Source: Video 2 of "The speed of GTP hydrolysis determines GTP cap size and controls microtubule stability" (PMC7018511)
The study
The authors make recombinant human α/β-tubulin in insect cells, wildtype or mutated at the catalytic glutamate 254 of α-tubulin, and use purified proteins on glass to ask how GTP hydrolysis relates to microtubule behaviour and to binding of the end-binding protein EB3.

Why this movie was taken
It is the wildtype condition of a nucleation assay that was also done with mutant tubulin. Unlabelled wildtype tubulin at 5 µM (label in frame) is flowed over a passivated glass surface carrying immobilised rigor kinesin-1 (Kin1rigor), with GTP, at 30°C. No microtubule seeds and no cells are present. Imaging is label-free interferometric scattering (iSCAT) microscopy: grey level comes from scattered laser light, not from a fluorescent marker. Background-divided and filtered images; the paper does not identify the individual bright spots. Single panel. Clock in min:s, running from 01:00 to 08:54, roughly 5 s between frames judging by the clock. Scale bar 5 µm.

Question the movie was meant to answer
What, if anything, does wildtype tubulin at this concentration form on the surface over several minutes without seeds?

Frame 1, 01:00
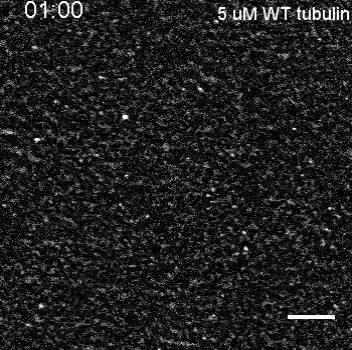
The system is a minimal one: purified wildtype α/β-tubulin dimers, GTP and a glass surface bearing rigor kinesin-1, a motor that grips microtubules without walking. GTP-bound dimers add end to end and side by side to build a hollow tube. When a new dimer docks, glutamate 254 of its α-tubulin completes the catalytic site around the GTP on the β-tubulin beneath it, so hydrolysis follows assembly and weakens the lattice behind the growing end. Starting a tube is harder than extending one, because a small oligomer has few lateral contacts and tends to fall apart before it is large enough to grow. In other work with brain tubulin, spontaneous nucleation usually needs well above 5 µM, while existing ends can grow near this concentration. Without seeds, the assay asks whether wildtype dimers cross that barrier; rigor kinesin should hold any microtubule that forms and may itself help stabilise early assemblies.

At 01:00 no microtubule is evident. A microtubule should scatter as a continuous straight line, but the surface shows only scattered compact spots over a speckled background. The brightest spots could be tubulin oligomers, protein aggregates or surface contaminants; scattering alone cannot tell them apart. Single dimers probably scatter too weakly to stand out here.

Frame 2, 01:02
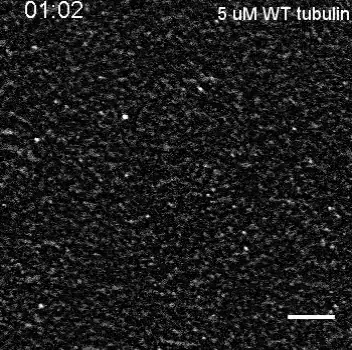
Wildtype tubulin has not visibly built a microtubule in these two seconds: no straight, continuous line appears, and the changes between spots are no larger than the background flicker. The interval is too short to say much about nucleation. In a companion recording of the same wildtype tubulin at 5 µM, growing from seeds with EB3 present, microtubule ends advance at only about 0.5 µm per minute, so even a growing end would gain some 20 nm here, less than optical microscopy can resolve.

The brightest particles do hold the same positions. A small aggregate free in solution would diffuse micrometres in this time, so these are attached to the glass. Two of the fainter ones lie about 1 µm apart on an oblique line near the right margin, with a dim gap between them. Rigor kinesin could be holding small tubulin assemblies, but aggregates or contaminants stuck nonspecifically would look the same. None lengthens into a filament, so nothing yet marks them as nuclei.

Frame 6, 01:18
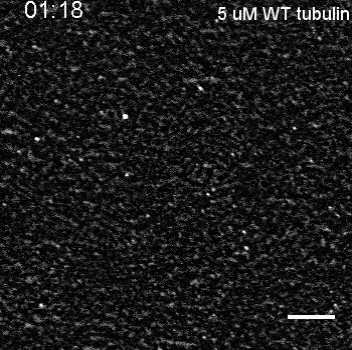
Wildtype tubulin still has not built a detectable microtubule. Over these 16 seconds, no straight filament appears, and the bright particles stay compact and fixed to the glass. A faint, patchy streak beside one particle was already present at 01:02 and neither extends nor sharpens, so it is more likely uneven background than a growing tube.

At about half a micrometre per minute, as in the seeded companion recording, an end would have gained only about 0.15 µm, below the resolution limit. A new short microtubule could therefore still pass for a spot, but the persistent particles show no sustained elongation or brightening that would single one out as a nucleus. Below detection, GTP-tubulin dimers are probably associating into small oligomers that fall apart before gaining enough lateral contacts to grow. That would fit a nucleation barrier, though this interval is too short to distinguish a delay from a failure to nucleate.

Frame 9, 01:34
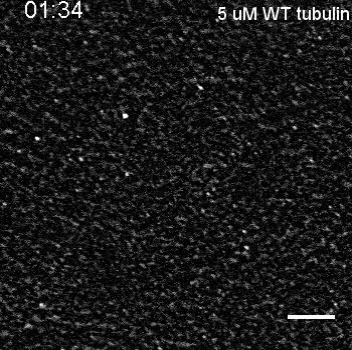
Wildtype tubulin still shows no detectable polymerisation: no filament emerges over these 16 seconds, and the main bright particles stay compact at the same sites. One particle looks slightly brighter and another fades, but these changes are close to the background flicker, so they do not show tubulin adding or leaving. The patchy streak noted earlier stays broken and ill-defined, which again favours uneven background.

The wait is only starting to become informative. At about half a micrometre per minute, a microtubule growing steadily since 01:00 would have gained about 0.3 µm, less than the width of one of these blurred particles, so it would only just begin to look elongated. None of the persistent particles does, but that does not yet exclude a growing end at any of them; stalled assemblies, inert aggregates and contaminants are all possible too. Small oligomers may still be forming and dissolving below detection.

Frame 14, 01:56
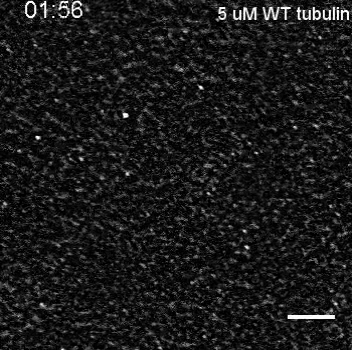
Wildtype tubulin still forms no detectable microtubule: nearly a minute into the recording, no straight filament has emerged and the established particles remain compact at their sites. An end growing steadily since 01:00 at the companion's half micrometre per minute would by now have added about 0.5 µm, enough to look elongated, so these particles are unlikely to be growing microtubules.

Two small changes outlast the flicker. A faint compact spot to the right of centre becomes distinguishable and persists, and a blurred patch strengthens close to the oblong particle above centre. Material may have settled on the glass, perhaps a tubulin oligomer caught by rigor kinesin, but a small aggregate, contaminant or changing background would look the same. Neither elongates, so neither is evidence of nucleation. Meanwhile the patchy streak weakens without ever becoming a line, supporting uneven background. Tubulin oligomers may still be forming and dissolving unseen, with none yet producing visible growth.

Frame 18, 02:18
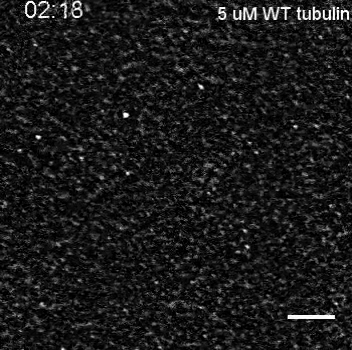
Wildtype tubulin still does not visibly polymerise. Over these 22 seconds no filament appears, and the established particles neither lengthen nor leave the surface. A few faint spots drift slowly in brightness, but most differences remain within the background flicker, so they give no clear evidence of dimers adding or leaving.

An end growing steadily since 01:00 at about half a micrometre per minute would now have added about 0.7 µm, which should be resolvable. Steady growth at that rate is therefore hard to reconcile with any of these particles, although slower growth or a late-starting nucleus could still escape notice.

The simplest reading is that supply of dimers is not producing a stable nucleus: oligomers probably lose subunits faster than they gain the lateral contacts needed to close into a tube. The images cannot show that turnover, and a long lag before nucleation remains possible.

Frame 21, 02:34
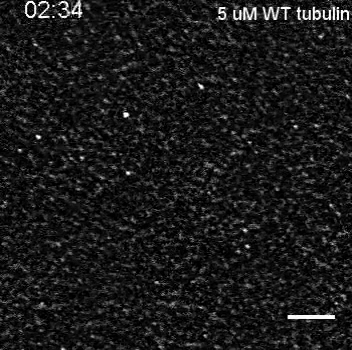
Wildtype tubulin still shows no established polymerisation. The persistent particles stay at their sites without lengthening over these 16 seconds, including a slightly oblong one above centre that keeps the same short form, so none behaves like a nucleus feeding a growing tube.

The oblique pair of spots near the right margin stands out better at 02:34, but it is not new: both spots sat at the same sites, about 1 µm apart, at 01:00, and the upper one had only dimmed in between. Tubulin adding at an end would move that end outward, and half a micrometre per minute since 01:00 would have added about 0.8 µm. The spacing instead stays fixed, so this is not a growing microtubule; two neighbouring oligomers, aggregates or contaminants, or a short stalled assembly held by rigor kinesin, remain possible.

The faint spot right of centre and the blurred patch near the oblong particle, both stronger at 01:56, have faded again. Neither became a nucleus, and brief retention of material or changing background could explain both. A nucleation barrier remains the best explanation, though a long lag is still possible.

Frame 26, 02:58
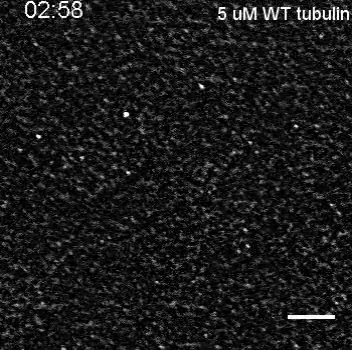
Wildtype tubulin still forms no established microtubule. The oblique pair near the right margin persists at the same sites throughout these 24 seconds, with the dim gap between its spots and the roughly 1 µm spacing it had at 01:00. Material is probably attached there, but two minutes at half a micrometre per minute would have added about 1 µm, so no end is growing steadily. A short, non-growing microtubule caught by rigor kinesin remains possible, but so do two neighbouring oligomers, aggregates or contaminants.

One particle near the lower left corner has lost signal over a longer stretch: among the brightest at 01:00, it has faded gradually and is now only moderately above the background. It may be a tubulin assembly losing subunits, an aggregate loosening from the glass, or an effect of slowly changing background, since the stage has crept by about a quarter of a micrometre. The brightest particles, including the oblong one, neither lengthen nor leave. Two minutes without clear elongation still favours a nucleation barrier, though a longer lag is not excluded.

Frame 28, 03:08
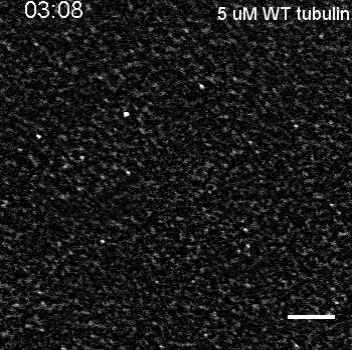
Wildtype tubulin still forms no visible filament, but one site on the glass now gains material abruptly. In the lower left of the field, a place with no particle at 02:54 shows a faint spot at 02:58 that is clearer by 03:04 and stands out at 03:08, while its established neighbours hold steady. Scattering increases with the amount of protein within the spot. The rise takes only about 15 seconds, so a ready-made oligomer or aggregate probably landed and was caught, by rigor kinesin or nonspecifically, although rapid addition of subunits would look similar. Ten seconds of growth at half a micrometre per minute would add only about 0.1 µm, so a nascent microtubule would still look compact. Its later behaviour matters: a nucleus should lengthen, whereas a caught aggregate should not.

The pair near the right margin is essentially unchanged, still two spots with a dim gap rather than a line. The nucleation barrier remains the best reading.

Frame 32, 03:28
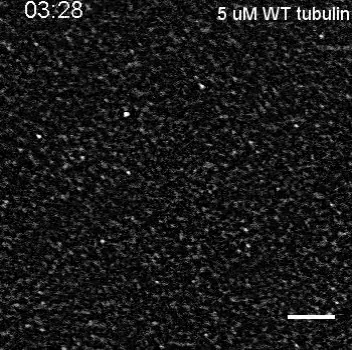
Wildtype tubulin still has no established microtubule, and the particle that arrived in the lower left has not behaved like a nucleus. It persists but stays compact, and its brightness wavers without climbing further. That fits an assembly or aggregate that attached in one event and then stopped gaining detectable mass, although 20 seconds of growth would add only about 0.2 µm, so a slow or stalled nucleus is not excluded.

A particle near the upper right margin becomes clearer over the interval, so protein may be accumulating or settling there. Just below it, a faint streak about 3 µm long strengthens. It was already weakly present at 03:08 and brightens in patches along its length rather than extending from a tip. A microtubule settling onto rigor kinesin could do this, but the broken texture makes uneven background more likely. Whether it sharpens into a continuous line will decide. The nucleation barrier still fits best.

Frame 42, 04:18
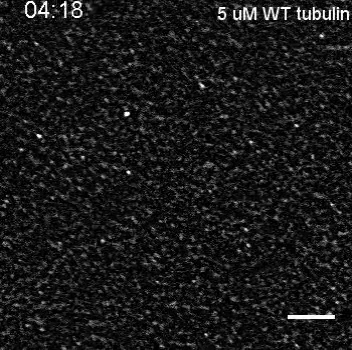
Wildtype tubulin still builds no established microtubule. The particle that arrived in the lower left at about 03:08 is still there, compact and close to its earlier brightness; it wavers but shows no lasting loss. It therefore neither grows nor clearly falls apart, which is more like an inert aggregate or a stalled, firmly held assembly than an oligomer exchanging many subunits. Fifty seconds at half a micrometre per minute should have added about 0.4 µm, and 70 seconds since its arrival more than half a micrometre, so this is not a steadily growing nucleus.

The particle near the upper right margin persists and brightens a little more but stays compact. The faint streak below it also persists, so it is not momentary speckle, yet it remains patchy and gains no length at its visible end. That argues against steady growth there, although a stalled microtubule held by rigor kinesin is not excluded. More than three minutes of recording without clear elongation continues to favour a nucleation barrier.

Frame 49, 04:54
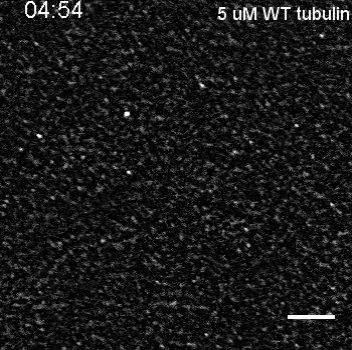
Wildtype tubulin still shows no established microtubule, and the faint streak near the upper right margin now looks even less like one. It weakens in patches along its length and is barely distinguishable by 04:54. A depolymerising microtubule should instead shorten from an end, and on rigor kinesin it should do so slowly: in other work such a surface slowed plus-end shrinkage about 60-fold, to some 0.16 µm per minute [PMC3921467]. Microtubule loss is therefore a poor fit. Similarly broken, roughly parallel texture is clearer low in the field at 04:54, so slowly changing uneven background is the better explanation.

The brightest particles stay attached and compact, and the oblong one keeps its short form. A smaller particle right of centre is dimmer at the end. It could be an oligomer losing subunits or an aggregate shifting on the glass, but one dim reading is close to flicker. After nearly four minutes, uninterrupted growth could have added about 2 µm, so wildtype dimers are probably still failing to build a stable nucleus, even with rigor kinesin present.

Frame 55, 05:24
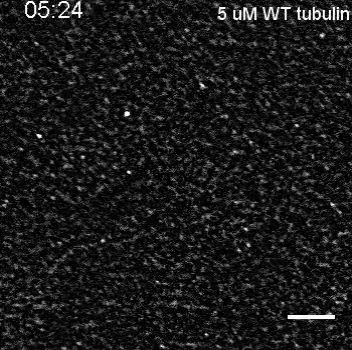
Wildtype tubulin still has no established microtubule, although two faint structures deserve a check. In the lower left, a patchy arc through the compact particle becomes slightly easier to follow, but much of it was already weakly present at 04:54. It gains contrast in pieces along several micrometres, with no advancing tip, whereas an end growing at half a micrometre per minute would add only about 0.25 µm in 30 seconds. A microtubule settling gradually onto rigor kinesin could look similar. The broken texture and bend make slowly changing background more likely, since a free microtubule is stiff over this distance.

The pair near the right margin looks brighter and more joined than it did at 03:28, so one short structure is harder to dismiss than before. It remains about 1 µm long, as it was at 01:00, so even if it is a short microtubule held by rigor kinesin, it is not elongating measurably. Wildtype dimers therefore still show no sustained growth, which continues to favour a nucleation barrier.

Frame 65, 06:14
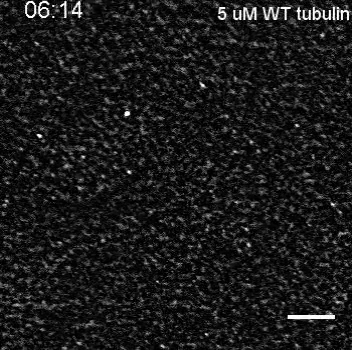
Wildtype tubulin still forms no established microtubule, and neither faint structure from the last note develops into one. The patchy arc in the lower left weakens a little in pieces along its length, leaving a faint trace at 06:14. A depolymerising microtubule should shorten from an end, so slowly changing background remains the better reading. The compact particle on the arc, which arrived at about 03:08, also dims, perhaps an oligomer losing subunits or an aggregate shifting on the glass. Other compact particles drift in brightness by similar amounts, so the changing background may be enough.

The pair near the right margin keeps both spots, but the bridge between them is fainter at the end, so the more joined look at 05:24 does not strengthen the case for a microtubule. Fifty seconds at half a micrometre per minute would have added about 0.4 µm, yet neither this pair nor the oblong particle lengthens. After more than five minutes of recording, wildtype dimers are probably still failing to pass the nucleation barrier, with rigor kinesin apparently not enough to overcome it.

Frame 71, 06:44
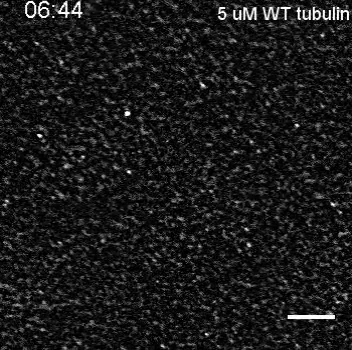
Wildtype tubulin still forms no established microtubule, although one faint feature strengthens. Left of centre, a blurred oblique streak about 1 µm long, already weakly present, brightens in place between about 06:24 and 06:44, while a spot roughly 2 µm to its right dims. Protein may have settled there, but the streak has no advancing tip, and gain beside simultaneous loss is what a slightly shifting background would give. The brightest particles stay attached and compact, and the oblong one keeps its short form, although an end growing at half a micrometre per minute would have added about 0.25 µm. The particle right of centre, a little brighter by 06:44, does not lengthen, and so small a difference is not good evidence of dimers adding.

The pair near the right margin again shows two spots with a dim gap. Its spacing has stayed about 1 µm for nearly six minutes. Two fixed oligomers, aggregates or contaminants explain that more simply than one microtubule, although a stalled one held by rigor kinesin is not excluded. Dimers are probably still forming only short-lived oligomers below detection, which keeps the nucleation barrier as the best reading.

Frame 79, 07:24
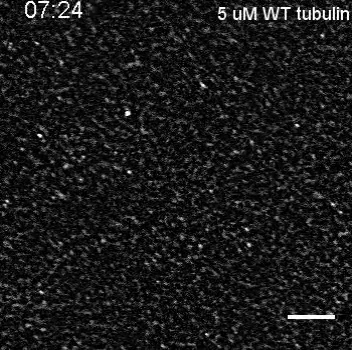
Wildtype tubulin still forms no established microtubule. Two compact spots become clearer and outlast flicker. One lies near the lower left corner, well below and several micrometres away from the particle that arrived at 03:08; it is weaker at 06:44, clearer by about 07:04, and remains so at 07:24 without lengthening. The other brightens over the same period to the right of and below centre. Tubulin oligomers could have gained subunits at these sites, but aggregates shifting against the glass, or faint background changing as the stage creeps by less than a tenth of a micrometre, would look the same, and the shared timing favours that. The particle that arrived at 03:08 holds its reduced brightness.

The other bright particles stay attached, and neither the oblong one nor the pair near the right margin lengthens, although 40 seconds at half a micrometre per minute would have added about 0.35 µm. More than six minutes of recording without sustained elongation fits dimers failing to build a stable nucleus at 5 µM, with any oligomer turnover hidden below detection. A longer lag is still possible.

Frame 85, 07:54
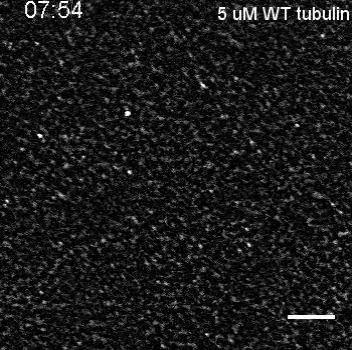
Wildtype tubulin still forms no established microtubule, although the oblong particle above centre looks more extended. A faint separate spot has lain about 1.1 µm to its upper left since the start of the recording, brightening and dimming in place, and by 07:54 the dim gap between the two has partly filled, so together they look like a particle with a tail. An elongating microtubule would carry its tip outward; this outer end stays where it was, and the same gap was nearly as filled at 04:54, so this is not new growth. A short stalled assembly held by rigor kinesin could bridge the two, but similar faint streaks run nearly parallel elsewhere, including through the pair near the right margin, so slowly changing background remains a strong alternative.

The compact spot near the lower left corner that had cleared by 07:04 dims again by 07:54, so it was not lasting gain of material. The other bright particles hold steady, and a nucleation barrier still fits best.

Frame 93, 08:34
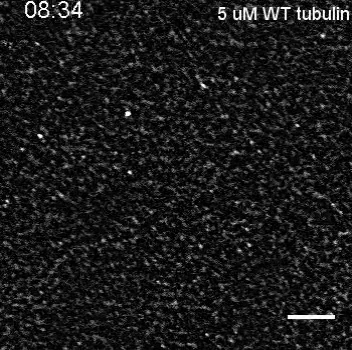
Wildtype tubulin still forms no established microtubule, and the oblong particle shows no growth. The bridge to its faint upper-left neighbour strengthens a little over these 40 seconds, but the outer end stays about 1.1 µm away, where it has been since the start. Steady addition of dimers at half a micrometre per minute would have moved a tip by about 0.35 µm. A short, stalled assembly held by rigor kinesin remains possible, but two fixed particles on a faint background streak fit at least as well, since similar broken streaks persist near the right margin and in the lower left without becoming sharp lines.

The brightest compact particles stay attached and do not lengthen. After about seven and a half minutes of recording, the likely picture is still that small oligomers fall apart below detection before they can support sustained growth at 5 µM, although a longer lag cannot be excluded.

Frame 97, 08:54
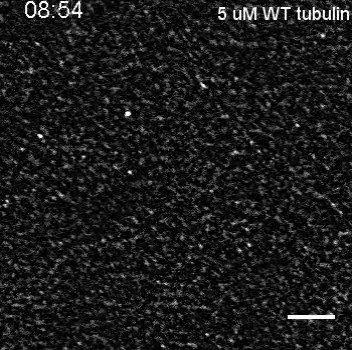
Wildtype tubulin ends the recording without an established microtubule, and these last 20 seconds bring no visible change in assembly. The oblong particle keeps its dim bridge to a fixed neighbour, the pair near the right margin does not extend, and the brightest compact particles stay attached. In the seeded companion recording of wildtype tubulin at 5 µM, with EB3, ends grow at about 0.5 µm per minute and reach some 1 to 3 µm before a catastrophe returns them to the seed. Structures of that length should have been seen here, and rigor kinesin should have slowed their loss.

So at 5 µM, without seeds, wildtype dimers form no clear filament within nearly eight minutes, even on rigor kinesin. Probably small oligomers lose subunits before gaining enough lateral contacts to become stable nuclei. That turnover stays unseen, and a longer lag or rare nucleation elsewhere is possible. Because the seeded companion shows wildtype tubulin elongating at this concentration, inactive protein is a less likely explanation than a nucleation barrier. In the companion nucleation assay, E254A tubulin at only 4 µM shows filaments from 01:00 and a dense mesh within a few minutes, which suggests that the catalytic glutamate, and probably GTP hydrolysis, helps keep wildtype nuclei unstable. The wildtype movie alone could not show that.

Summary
GTP-bound α/β-tubulin dimers must gain enough end-to-end and side-to-side contacts to become a nucleus before they can grow as a microtubule. Without seeds, wildtype dimers at 5 µM had to start that process themselves, while rigor kinesin on the glass could hold whatever formed. At 01:00 the surface carried only compact particles, and the brightest stayed attached to 08:54. The clearest event was an arrival: a particle in the lower left appeared between 02:54 and 03:08, then stayed compact, dimmed somewhat by 06:14 and never lengthened. A particle near the lower left corner faded over the first minutes. An oblique pair near the right margin was present from 01:00 at a fixed spacing of about 1 µm, more joined at some times than others. The oblong particle above centre had a faint neighbour at a fixed 1.1 µm, and the gap between them partly filled late in the movie. In a companion recording, 5 µM wildtype tubulin grows from seeds, with EB3, at about 0.5 µm per minute and gains 1 to 3 µm before catastrophe; no structure here did so. Probably most oligomers fell apart before becoming stable nuclei, but that turnover was not resolved.

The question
Wildtype tubulin forms no clear, sustained microtubule here in nearly eight minutes; the surface holds mainly compact particles of unknown identity. The movie answers the question fairly clearly for long filaments: 01:00, 03:28, 06:44 and 08:54 show largely the same particles and no sharp, growing line, whereas the companion assay with 4 µM E254A tubulin shows filaments from 01:00 and a dense mesh within a few minutes. It answers only partly for short or stalled assemblies. The right-margin pair and the oblong particle with its neighbour are each about 1 µm long and faintly bridged, so I would not exclude short microtubules at either, but neither grew. A longer lag and rare nucleation outside the field remain possible. Poorly active protein is less likely, because wildtype tubulin elongates from seeds at this concentration in the companion movie. The mutant comparison suggests that GTP hydrolysis restrains nucleation, although one wildtype movie cannot show it.

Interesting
1. The oblong particle and the right-margin pair lie on faint, roughly parallel streaks whose ends do not move for nearly eight minutes. They could be stalled assemblies held by kinesin, or fixed particles on uneven background. Confidence in microtubules is low. Test: record longer, add labelled EB3 or trace labelled tubulin, and see whether cold removes the streaks.

2. The lower-left particle appears within about 15 seconds, the sharpest change in the movie, and then does not grow. A ready-made oligomer or aggregate landing explains this best. Slower gains and losses elsewhere, such as the spot near the lower left corner that clears around 07:04 and dims by 07:54, may be background changing as the stage creeps. I am fairly sure of the changes, not the cause. Test: calibrated iSCAT mass measurements across tubulin concentrations, and without tubulin.

3. The brightest particles persist without seeding visible growth, so surface-held material is not sufficient for nucleation. I am confident in their persistence, but not that they are tubulin. Test: label tubulin, omit kinesin, clear aggregates by centrifugation, and add seeds in the same chamber to confirm that this protein can elongate.

